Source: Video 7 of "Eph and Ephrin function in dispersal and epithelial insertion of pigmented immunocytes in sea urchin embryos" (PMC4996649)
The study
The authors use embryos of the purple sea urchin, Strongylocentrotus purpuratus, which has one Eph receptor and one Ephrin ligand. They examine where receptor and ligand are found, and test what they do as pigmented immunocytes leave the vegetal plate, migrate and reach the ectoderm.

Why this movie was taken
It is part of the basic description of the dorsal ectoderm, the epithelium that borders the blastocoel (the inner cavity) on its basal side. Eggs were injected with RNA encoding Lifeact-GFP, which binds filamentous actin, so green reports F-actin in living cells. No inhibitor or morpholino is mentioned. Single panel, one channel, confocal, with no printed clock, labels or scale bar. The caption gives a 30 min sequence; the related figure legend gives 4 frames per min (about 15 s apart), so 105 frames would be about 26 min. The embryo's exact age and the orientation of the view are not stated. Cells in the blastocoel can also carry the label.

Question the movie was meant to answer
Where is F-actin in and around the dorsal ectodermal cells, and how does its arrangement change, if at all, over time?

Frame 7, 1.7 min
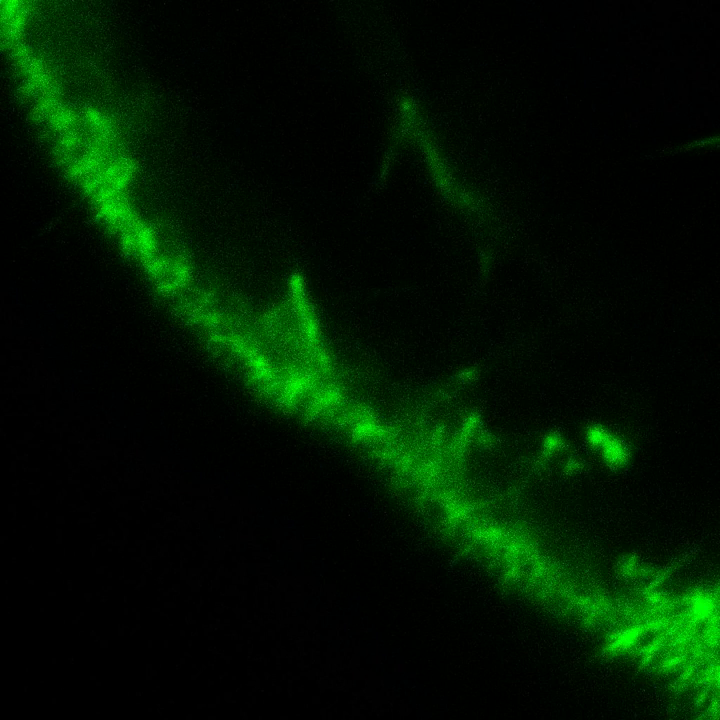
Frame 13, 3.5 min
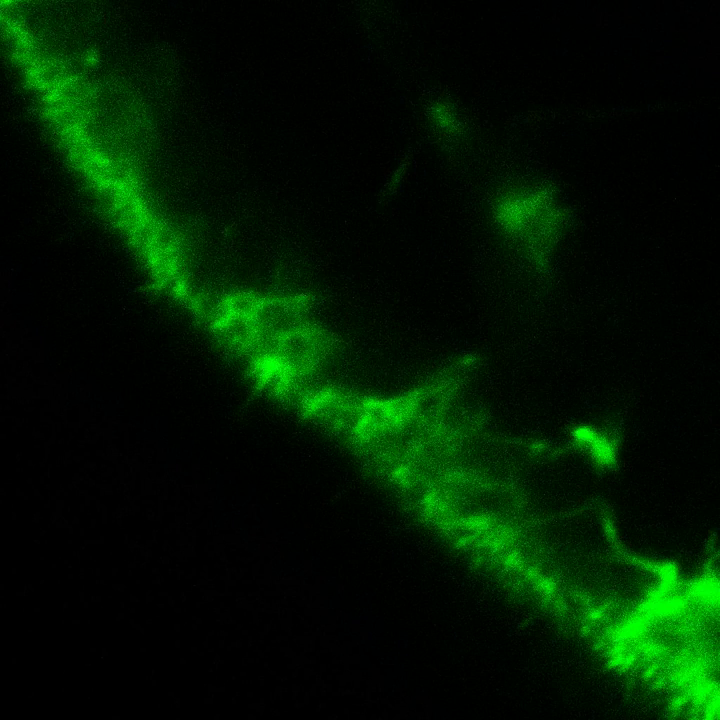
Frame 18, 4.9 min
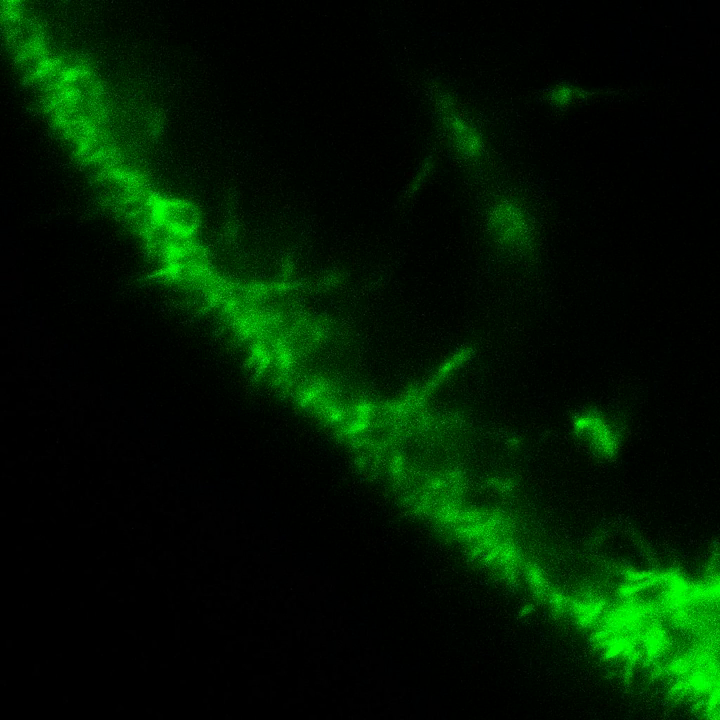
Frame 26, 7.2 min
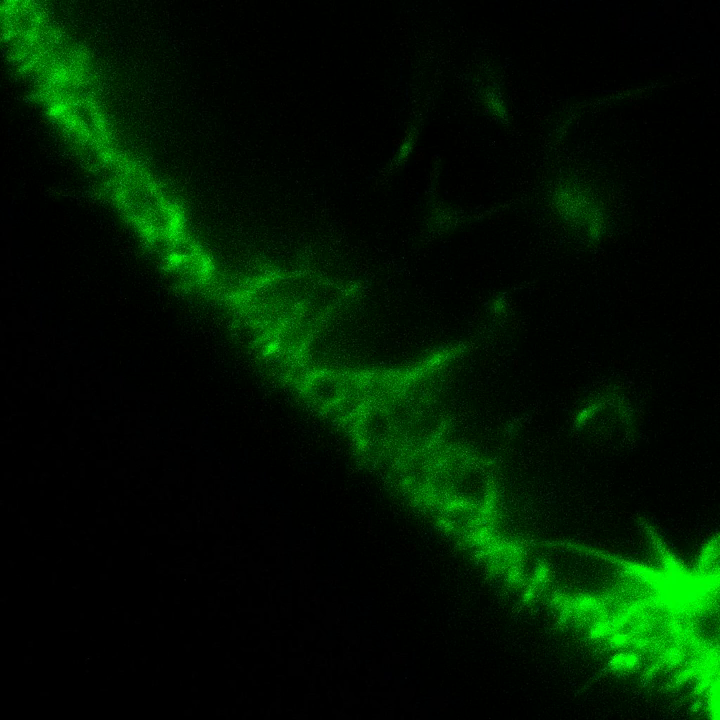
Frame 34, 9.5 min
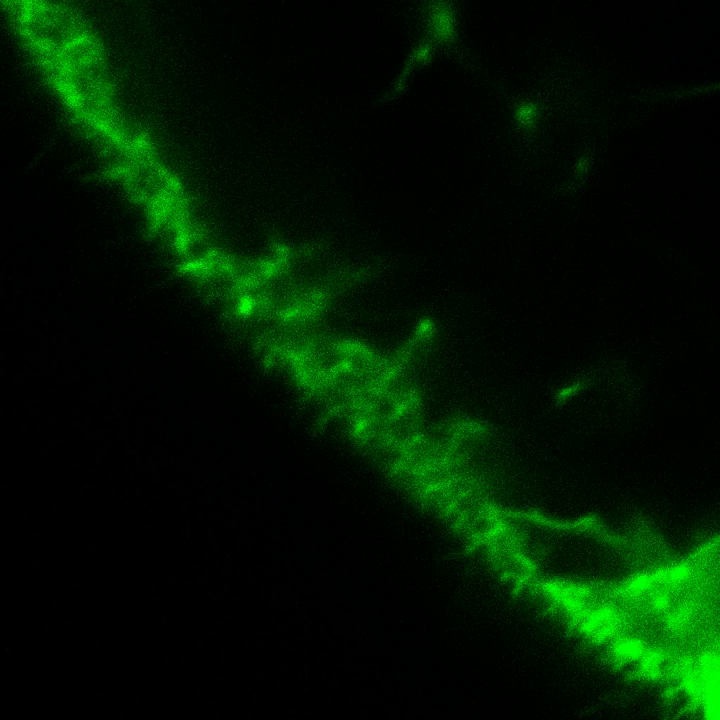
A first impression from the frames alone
Bridging processes have a thick near part, a thin far part and a recurring sharp bend: perhaps two filopodia joined end to end. Seen: at 3.5-4.0 min a thicker segment rooted in the strongly labelled stretch meets a thinner arm to the neighbour at an abrupt bend. At 7.5 min a thick tapered arm again meets a thin sagging strand at a kink, and a kink or bead lies in a similar place along the process at 9.2-10.1 min. Inference: a single filopodium under slack would be expected to curve or bend at varying places, so a repeated bend at a calibre change could mark a tip-to-tip or side-to-side contact between filopodia from two cells. Such a contact would matter for Eph-Ephrin style contact signalling. A single process bending where its actin bundle ends is the simpler alternative.

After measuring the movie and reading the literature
Kinked actin bridge stays with one cell
Thin actin bridges between two cells lining a sea urchin embryo really are kinked for a few frames, but the kink moves, and in the one release seen (1 of 2 bridges) the thread stayed with one cell, which speaks against two threads joined end to end without ruling out a brief side contact.

One strongly labelled cell in the dorsal ectoderm reaches towards its neighbour. The first reader saw a bright part and a dim part meeting at a recurring bend, and suggested two filopodia joined end to end. The decisive test, labelling the two cells differently in three dimensions, is not possible in this file.

The bends are real, but the frames contain two bridges in one embryo. The first bends by 45-59 degrees in three of its four frames, against 17-26 degrees in nearly straight frames. In frame 13 the near part is 3.7 times brighter at peak and somewhat wider. Widths are near the optical limit, so this is mostly actin signal, not calibre.

The bend does not stay put. Over frames 13-16 the near arm shortens from 91 to 12 pixels while the far arm lengthens from 67 to 131. By frame 16 the shaft is even. In frame 17 its neighbour end is free and the thread remains with the bright cell. Total signal is similar before and after release, though frame 18 is lower, perhaps through focus. The freed process then bends by 97 and 116 degrees. So in the one release seen, 1 of 2 bridges, sharp bending needs no partner, and an end-to-end joint fits poorly.

What makes the near part bright is untested. In frame 14 a spur continues past the bend. Two parallel filopodia with adding signals predict a spur about half as bright as the near arm; it is equally bright (575 against 572 per pixel). That goes against my simplest version. It fits a bright shaft with its own tip and a thin branch or side contact near its end, seen in one frame only. Because the thread stays with the bright cell, a branch or second filopodium of that cell is favoured; a neighbour's filopodium pulled off and kept is not excluded.

The second bridge is undecided. It tapers smoothly, kinks in 27, straightens in 30-32, kinks again in 34-35 at a similar place in the image, and its brighter side switches. It fades before any release.

No kinked two-cell bridge appears in the two other movies opened. Video 6 does show hooked free processes and two crossing or touching processes of unknown origin, which keeps side contact possible.

The source paper does not describe the bends, and Fig 2M arrows mark other processes. Filopodial bending and buckling is known, as are cytoneme contacts in flies. This is mostly ordinary filopodial behaviour.

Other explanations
1. Two cells' filopodia tip to tip. For: bend plus signal step in 13 and 27. Against: moving bend, far arm lengthening 67 to 131 px, spur past the junction (1 frame), thread kept by the bright cell. A: 0.05.
2. Two cells' filopodia side by side. For: spur as bright as the near arm in frame 14; B's neighbour-side bright segment in 31-37; touching or crossing processes in Video 6. Against: in A the neighbour's filopodium would have to detach and be kept by the other cell. A: 0.2; B: 0.2.
3. Single bending process with no second element. For: bends in the freed process; a bend of about 31 deg in another free process, frame 28 (hand-placed points). Against: frame 14 three-armed junction and the signal step. A: 0.25.
4. Focus change along an oblique process. For: single plane, B near end dims in 30-34, B fades in 38-42, frame 18 signal dip. Against as sole cause: three-armed junction. Contributory.

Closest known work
Nearest: PMC8960877 (opened, passages). Same: Lifeact-labelled filopodia bend, buckle and coil within minutes, no partner needed. Differs: cultured cells. Left as new here: only one description of a kinked bridge releasing in sea urchin ectoderm, n = 1.
PMC8131103 (opened, passages): cytoneme-cytoneme contacts along their length, shown by GRASP between fly clones; this movie has no two-cell label.
PMC9203819 (opened, passages): direct contacts between source and recipient cytonemes in fly FGF signalling.
PMC3788765 (opened, passages): transient dendritic filopodia-filopodia contacts, mostly at least 1 h; A was seen bridging for 4 frames, about 1 min.
PMC4996649 (source, opened) cites Andrews 1897 for branching and fusing; original not read.
PMC5565369: not opened, abstract only.

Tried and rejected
Parallel filopodia whose signals simply add: not met by the frame 14 spur. First tracing pass: short window underestimated bends; replaced by line fits with jittered end points. Bend fractions in near-straight frames jump between ends and were not used. Smoothed widths replaced by Gaussian fits to raw pixels. Frame 35 far width (13 px) mixes beads. Strip signal has background error: shifted control strips gave -89 to +21 per px, so only large differences are used. Treating frames 13-36 as one process was rejected after viewing every frame.

